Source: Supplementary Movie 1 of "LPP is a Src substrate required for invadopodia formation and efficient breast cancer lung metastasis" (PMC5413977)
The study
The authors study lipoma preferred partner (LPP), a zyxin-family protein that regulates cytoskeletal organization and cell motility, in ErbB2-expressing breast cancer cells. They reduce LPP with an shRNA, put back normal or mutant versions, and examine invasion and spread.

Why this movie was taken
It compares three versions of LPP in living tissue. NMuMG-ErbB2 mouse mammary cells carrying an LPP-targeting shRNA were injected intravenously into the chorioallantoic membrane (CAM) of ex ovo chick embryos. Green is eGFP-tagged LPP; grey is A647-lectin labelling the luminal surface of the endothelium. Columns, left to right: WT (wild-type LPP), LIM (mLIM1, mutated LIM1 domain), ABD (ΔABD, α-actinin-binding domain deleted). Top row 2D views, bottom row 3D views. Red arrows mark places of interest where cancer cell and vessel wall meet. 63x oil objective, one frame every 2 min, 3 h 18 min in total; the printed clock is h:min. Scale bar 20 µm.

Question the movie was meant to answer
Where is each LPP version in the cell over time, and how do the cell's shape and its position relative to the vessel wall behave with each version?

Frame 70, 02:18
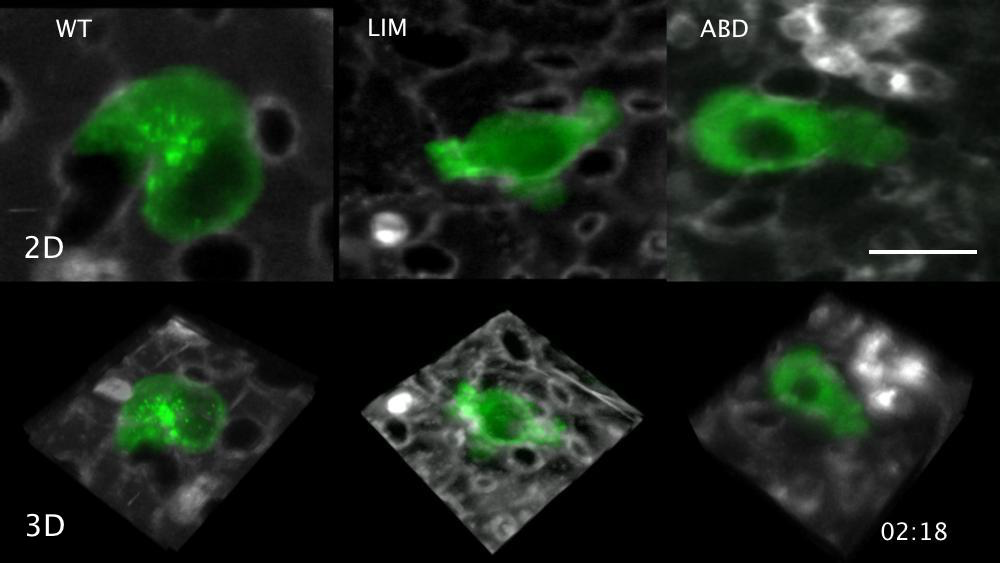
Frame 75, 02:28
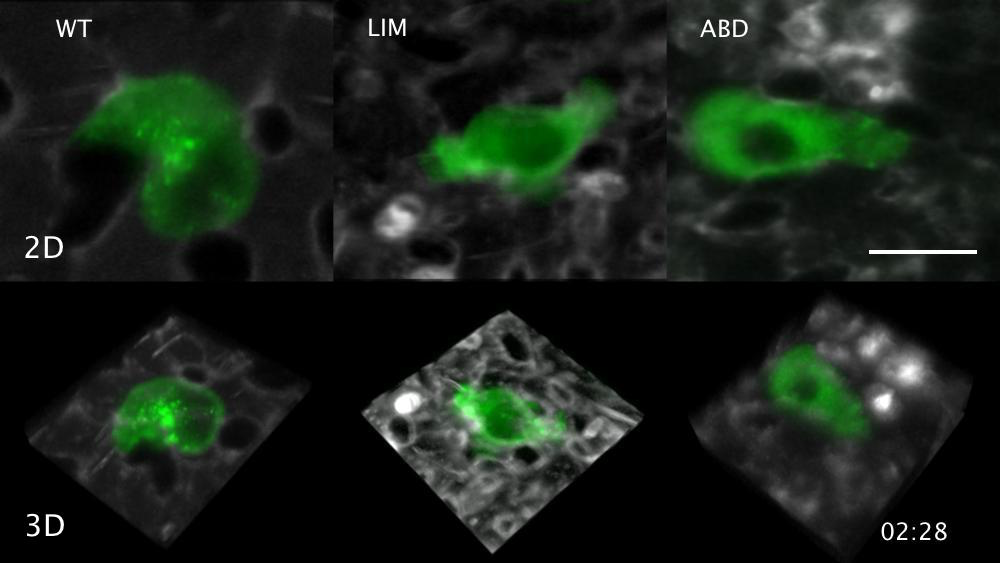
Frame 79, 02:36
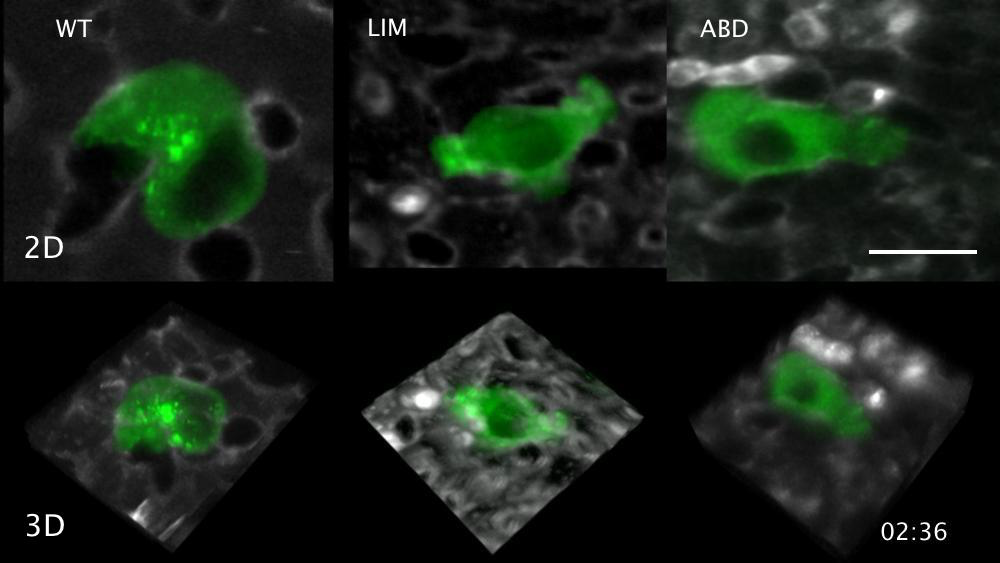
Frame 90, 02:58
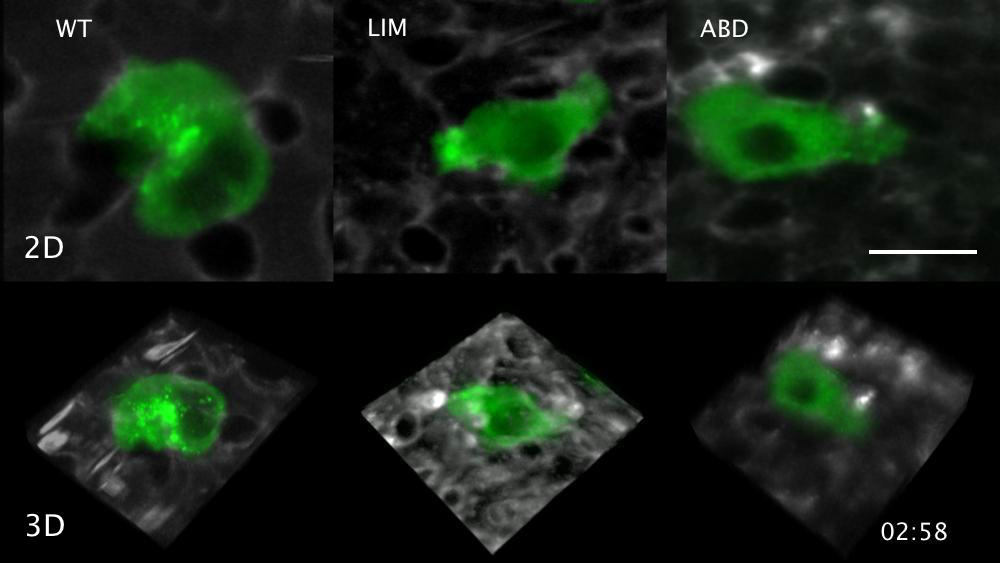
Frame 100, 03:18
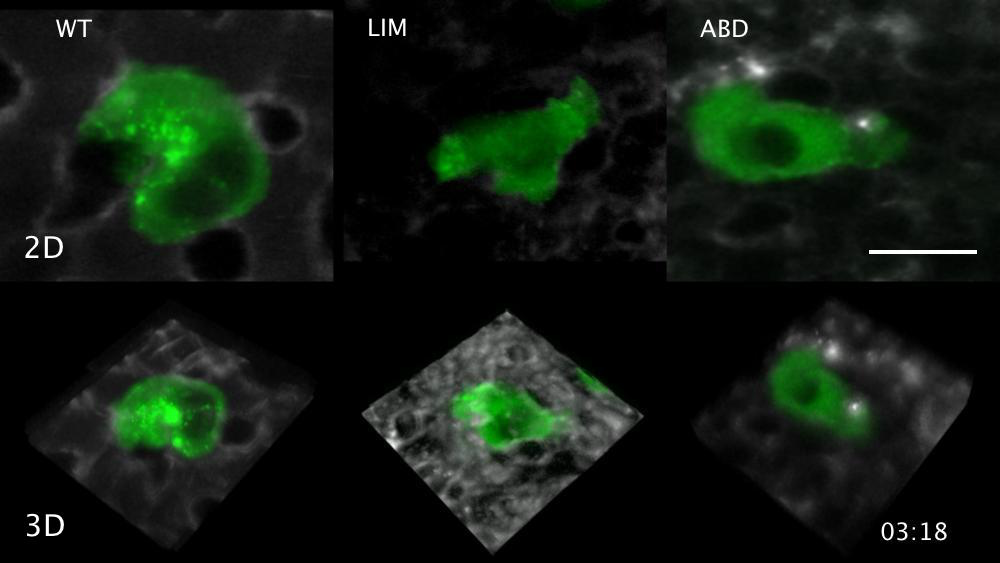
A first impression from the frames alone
A host body creeps about 10 µm onto the tumour cell's arm over an hour and stays docked. Frames: at 02:18 a bright spot lies in a lectin-rimmed oval body away from the arm. A matching spot is nearer at 02:26-02:36 and 02:44, touches the arm by about 02:48-02:58, and overlaps its margin at 03:18. Using the scale bar, it moves about 10 µm in 60 min while the dark island above the cell barely moves, so whole-field drift is an unlikely cause. Other lectin-bright bodies come and go between volumes, whereas this one makes small steps in one direction. Inference: it may be a crawling or adherent leukocyte or thrombocyte, with the bright spot a lectin-rich cap or ingested lectin, inspecting or gripping the arrested cell. Passive dragging by the changing tumour cell, or a run of different cells, is also possible. The notes call it a host cell pressed against the arm but do not treat its slow approach as a behaviour.

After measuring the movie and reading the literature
Probable blood cell comes to rest against tumour cell
In one film of a chick-embryo capillary bed, one unlabelled, probable blood cell with a bright cap shifts about 10 µm, half of it in two jumps, until it rests at the edge of an arrested breast cancer cell's arm, and it is still there when the film ends.

What could not be tested comes first. There is no cell marker, raw depth stack or empty-capillary control, and only one event: 1 body beside 1 of 3 tumour cells in 1 movie. Cell type, crawling and attraction therefore remain inference.

What is seen is sound. In the ΔABD column a body with a very bright lectin cap moves 10.1 µm between frames 70 and 100, or 9.3-10.0 µm after three drift corrections. Against the arm's outline from before its arrival, 8 of 10 steps bring it nearer, from 8.4 to 0.2 µm. In the tilted 3D view the gap shrinks from 22.5 to 5 px by frame 91, then stays between 6 and 8 px and never closes. Bright grey hides green next to it, so a small gap is ambiguous: 'at or very near the arm' is as far as the film goes.

The first reader's picture needs narrowing. The frames contain 11 real time points; the rest are blends. The movement is not an even creep, since two steps of 3.7 and 3.0 µm make half the path. One happens as bright neighbours rearrange, but the old site emptied, the new site had been dark and the brightness carried over, which favours one moving body over a swap. A dent in the arm, which I first thought clear, is only possible: it holds at one of two columns, in 2 of 11 time points. The printed clock is also uncertain, because the paper's 2h48 panel matches the frame stamped 02:18.

What is it? The early oval with a rim, dark centre and polar cap, arriving with others, suggests a blood cell. The cap trails in 4 of 6 usable steps, failing in the two smallest. That hints at a leukocyte's rear, weakly. At about 0.16 µm/min it is below tabulated monocyte speeds near tumour cells in mouse lung, 1.5-6.7 µm/min. Passive lodging of a sticky cell in a jammed capillary is as likely as crawling. Another bright cluster also condenses and stays, and a lectin-rimmed body sits beside the LIM cell's arm, so nothing ties this to the construct or to attraction.

The source paper prints the body's starting image, unmarked, in Supplementary Fig. 8 but neither shows nor mentions its later rest, in what I examined. Host blood cells meeting tumour cells are well known in mouse. What is left is one modest chick example. Nuclear dye, a leukocyte or thrombocyte marker and unblended z-stacks would settle it.

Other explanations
1. Passive settling or packing in a jammed capillary. 
FOR: arrives in a batch, moves in jumps, slow; another lectin-bright cluster near (758,70) also condenses and stays put in frames 88-100. 
AGAINST: net movement continues after neighbours have cleared (frames 79-100). 
Probability 0.45.

2. Different cells in succession. 
FOR: coarse sampling, neighbours change completely at 73-76. 
AGAINST: old site empties, new site was dark, flux alike; same polar cap. 
Probability 0.10.

3. Lectin debris or a dying cell. 
FOR: bright body area falls from about 50 to 24 µm2 and the rim is lost. 
AGAINST: field grey median also falls 25 to 14; the early body is a well-formed oval with a dark centre. 
Probability 0.15.

4. Drift or the arm moving to the body. 
FOR: landmarks do shift 1.2-3.1 µm, partly downward. 
AGAINST: net 9.3-10.0 µm remains after three corrections; arm tip stays at x=900-906. 
Probability 0.03.

5. Closeness in projection without contact. 
FOR: 3D distance levels off at 5-8 px, never zero. 
AGAINST: bright grey suppresses measured green around the spot, which would itself leave such a gap; both views converge. 
Probability 0.25.

Rivals 1, 3 and 5 can hold together with the main reading.

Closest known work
Nearest opened: PMC8485030 (by keyword), a review of monocytes crawling inside vessels. SAME: blood monocytes meet circulating tumour cells and linger; tabulated mouse lung speeds 1.5-6.7 µm/min after tumour cells. DIFFERS: marked mouse cells in populations; ours is one unmarked chick body at about 0.16 µm/min net by the movie clock. 
PMC5673063 (by keyword): patrolling monocytes gather at and help clear melanoma cells in mouse lung, citing Hanna 2015; no single-cell docking track in passages read. 
PMC6756237 (by keyword): same CAM, lectin and confocal approach; passages returned do not describe host blood cells meeting tumour cells. 
PMC4192594 (abstract only): neutrophils crawling in capillaries toward bacteria. 
PMC2671458 (abstract only): neutrophil membrane domains gathering at the uropod. 
LEFT AS NEW: at most one track of one unlabelled body coming to rest beside one tumour cell in chick CAM. My searches, which match titles and abstracts only, returned no such report.

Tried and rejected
Whole-field drift and dragging by the tumour cell: rejected, although the lower lumen moved 3.1 µm. Contact-induced gathering of ΔABD-LPP: no support, since a brighter patch is visible at frame 73 before contact and green beneath the spot stays within the arm's range. Splitting of the spot in frames 74, 75, 83: blending. Lasting dent: claimed in my first draft, withdrawn to 'possible' because it is threshold-dependent at one of two columns and holds at only 2 of 11 time points at the other. Overlap with the arm in 3D: withdrawn. Shrinkage as biology: not claimed, grey fades and focus shifts. Cap always at rear: not claimed, 4 of 6 usable steps. The capped body before frame 68: not found, grey near the arm is at background in frames 38-65.

